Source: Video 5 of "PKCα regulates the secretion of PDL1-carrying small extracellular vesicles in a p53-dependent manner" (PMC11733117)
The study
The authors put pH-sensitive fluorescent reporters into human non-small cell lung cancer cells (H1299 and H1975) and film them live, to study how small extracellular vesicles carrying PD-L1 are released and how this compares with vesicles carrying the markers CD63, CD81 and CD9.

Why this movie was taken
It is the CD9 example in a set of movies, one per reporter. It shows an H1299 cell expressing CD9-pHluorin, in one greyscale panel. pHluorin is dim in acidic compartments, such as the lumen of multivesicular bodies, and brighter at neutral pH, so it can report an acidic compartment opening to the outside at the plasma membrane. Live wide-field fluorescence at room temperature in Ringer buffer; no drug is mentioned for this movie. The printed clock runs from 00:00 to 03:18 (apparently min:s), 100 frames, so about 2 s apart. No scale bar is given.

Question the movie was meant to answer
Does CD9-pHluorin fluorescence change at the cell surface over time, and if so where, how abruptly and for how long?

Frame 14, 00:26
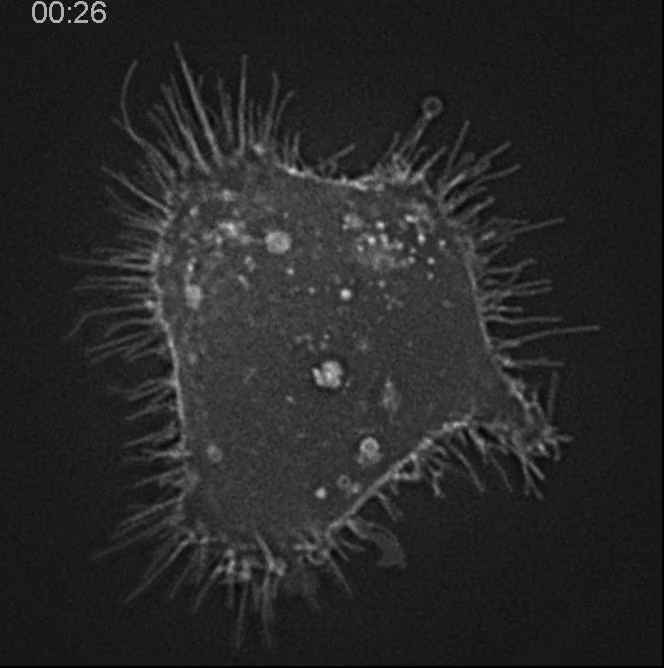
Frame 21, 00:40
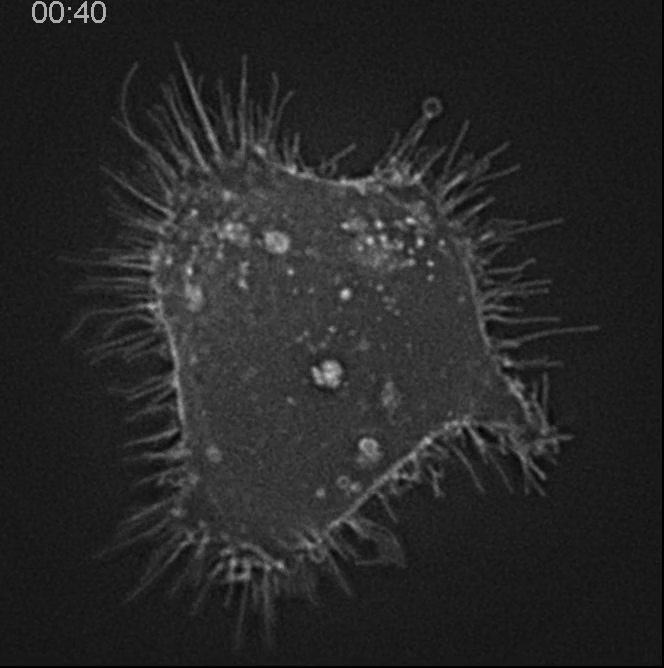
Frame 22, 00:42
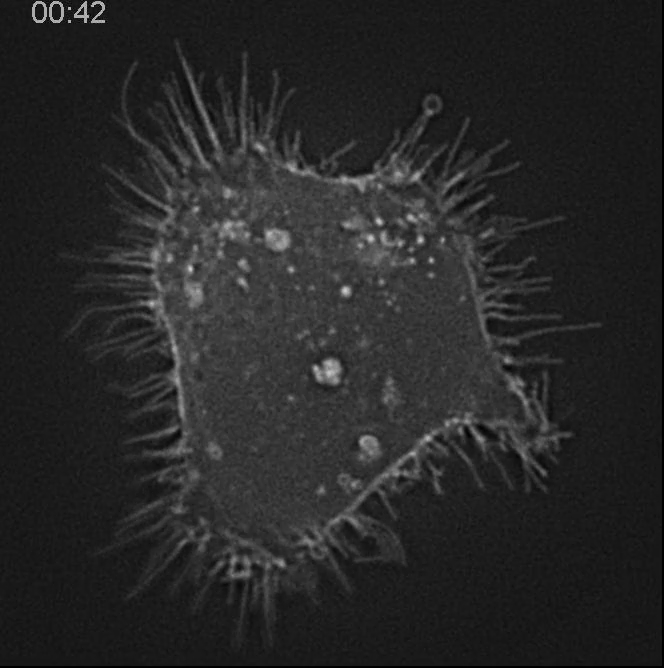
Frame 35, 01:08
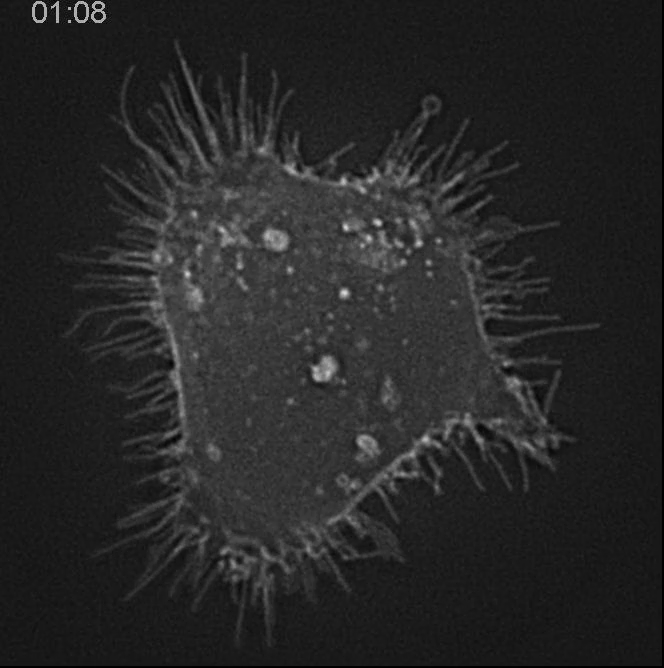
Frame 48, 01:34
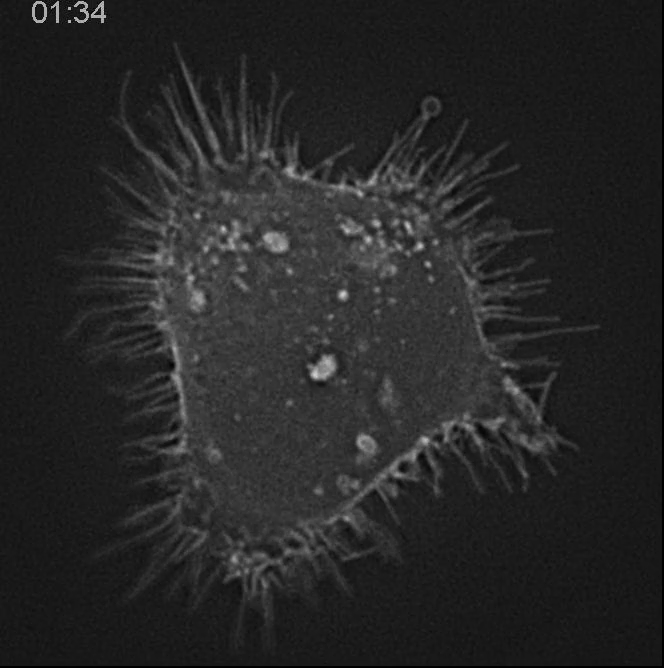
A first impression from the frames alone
One abrupt CD9-pHluorin flare that stays in place and fades over more than a minute. Seen: a punctum appears within one 2 s interval at 00:22 at a site that was dark before. It does not move, shows no halo, and fades to near background by about 02:00. Established: an acidic lumen opening to the outside de-quenches pHluorin at once, and freely mobile tetraspanin should leave such a small spot within seconds. Inference: part of the cargo may be held as vesicles trapped between the cell and the glass, or the fusion pore may stay narrow and the compartment keep its shape. A slow fade could also be re-acidification after a brief opening. These mechanisms predict different responses to external acid, so the slow tail is more informative than the onset.

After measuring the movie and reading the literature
A CD9 spot flashes on and slowly fades
In one lung cancer cell, one spot of the surface protein CD9 switched on within two seconds and then faded in place over more than a minute, which fits the long end of the vesicle-release events the paper already plots.

The cause of this flare cannot be tested in this movie: that needs an acid pulse during the fade and a second, pH-insensitive tag. What can be said is narrower.

Seen, as one clean event in one cell of the only CD9 movie: at a dark spot about 34 pixels from the solitary bright punctum, the signal above its surroundings jumped from about 4 to 61 grey levels between frames 11 and 12, the printed 00:22. Random sites varied by about 3. The spot stayed within about a pixel and kept its width. Half the signal was gone after about 20 s and a fifth remained at about 94 s. Three comparison puncta lost about a quarter to bleaching while this spot lost almost four fifths.

Several results weaken the first reading. The signal was not back to its starting level at 02:00. It rose again at the same site at frames 86-90 with faint spots nearby. Sharpening may hide a halo. My detector also gave 7 of 60 hits with time reversed, one scoring above the flare. By eye those were moving puncta or crowded structures, so the flare stands on inspection and its intensity trace, not on its score.

Inferred: an acidic compartment opening to the outside is the likeliest cause. A neutral carrier arriving between frames remains possible. Held vesicles, a narrow pore, re-acidification and a slow membrane patch all predict the same stationary fade, so the first reader's preference among them is undecided.

Like events appear in 4 of 4 other pHluorin movies (PD-L1, CD63, CD81); about 14 of 22 detections viewed looked clean. A calcium-sensor movie gave 0 of 37, a weak control. None of this repeats CD9.

The source paper already covers it. The legend calls Video 5 a typical CD9 fusion process, the text says CD9 signals in H1299 outlast those in HeLa, and Figure 2g plots 82 CD9 durations reaching just over 100 s. The trapping idea is in print too: Verweij et al. proposed entrapment or sticking for long CD63 and CD81 signals, found attached vesicles, and read short CD9 signals in HeLa as membrane deposition.

Essentially nothing new remains. Whether long CD9 events in H1299 are vesicle release or membrane deposition is a fair open question, but this single event does not bear on it strongly.

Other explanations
1. A neutral carrier entering focus between frames, later leaving: about 13%. For: wide-field, mobile puncta nearby, later rise at the same site. Against: full brightness at once, fixed place, constant width.
2. Acidic body fusing with a neutral internal compartment near the membrane: about 5%; Verweij et al. say their method cannot exclude this. Untested here.
3. For the tail, given opening: narrow pore or brief opening with re-acidification, about 30%. Predicts the same stationary fade; untested.
4. For the tail, given opening: membrane CD9 in a slow patch or taken up locally, about 20%. No spreading seen, but the halo test is weak.
5. Artefact: under 2%. The 11-12 frame difference is ordinary; jumps fall at 21-22, 38-39, 73-74 and 81-83; bleaching too small. Moving puncta can fool the detector, but no motion is seen at this site.

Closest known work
PMC11733117 (opened; source, nearest): same reporter, cell line and event class, CD9 durations plotted past 100 s. Only this event's decay fit is not there.
PMC5839777 (opened in passages; nearest outside): tetraspanin-pHluorin in HeLa, CD63 mean 106.55 s, long CD63 and CD81 but short CD9; proposes entrapment under the cell or sticking, found attached vesicles, tetherin loss did not shorten CD63 signals. Differs: one long CD9 event in H1299.
PMC7190671 (opened in passages): CD63-pHluorin deposits stay on the substrate; two-colour version exists. CD63, not CD9.
PMC8289845 (opened in passages): a fraction of CD9 reaches shared, possibly acidic compartments in HeLa; no CD9 flare kinetics in passages read.
PMC5033606 (abstract only): exosomes held on the surface by tetherin.
Left as new: essentially nothing; an untested mechanism for one tail.

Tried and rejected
Noise: rejected against 60 random sites. Drift or splice: jumps do not coincide with onset. Bleaching as the cause: rejected. Detector score as proof: rejected, since reversed time gives 7 of 60 hits, up to 17.0 against 15.4; visual check was needed. Counting all automatic detections in Videos 1-4 as repeats: rejected; several wander. In Videos 2 and 3 reversed time also gave hits (5 and 12, against 29 and 17 forward), in Videos 1 and 4 fewer (2 and 1, against 12 and 4). Lateral spreading: not detected, weak test. Two-phase decay: fits better but insecure. Five literature searches on pHluorin kinetics and one on tethering gave no nearer paper.

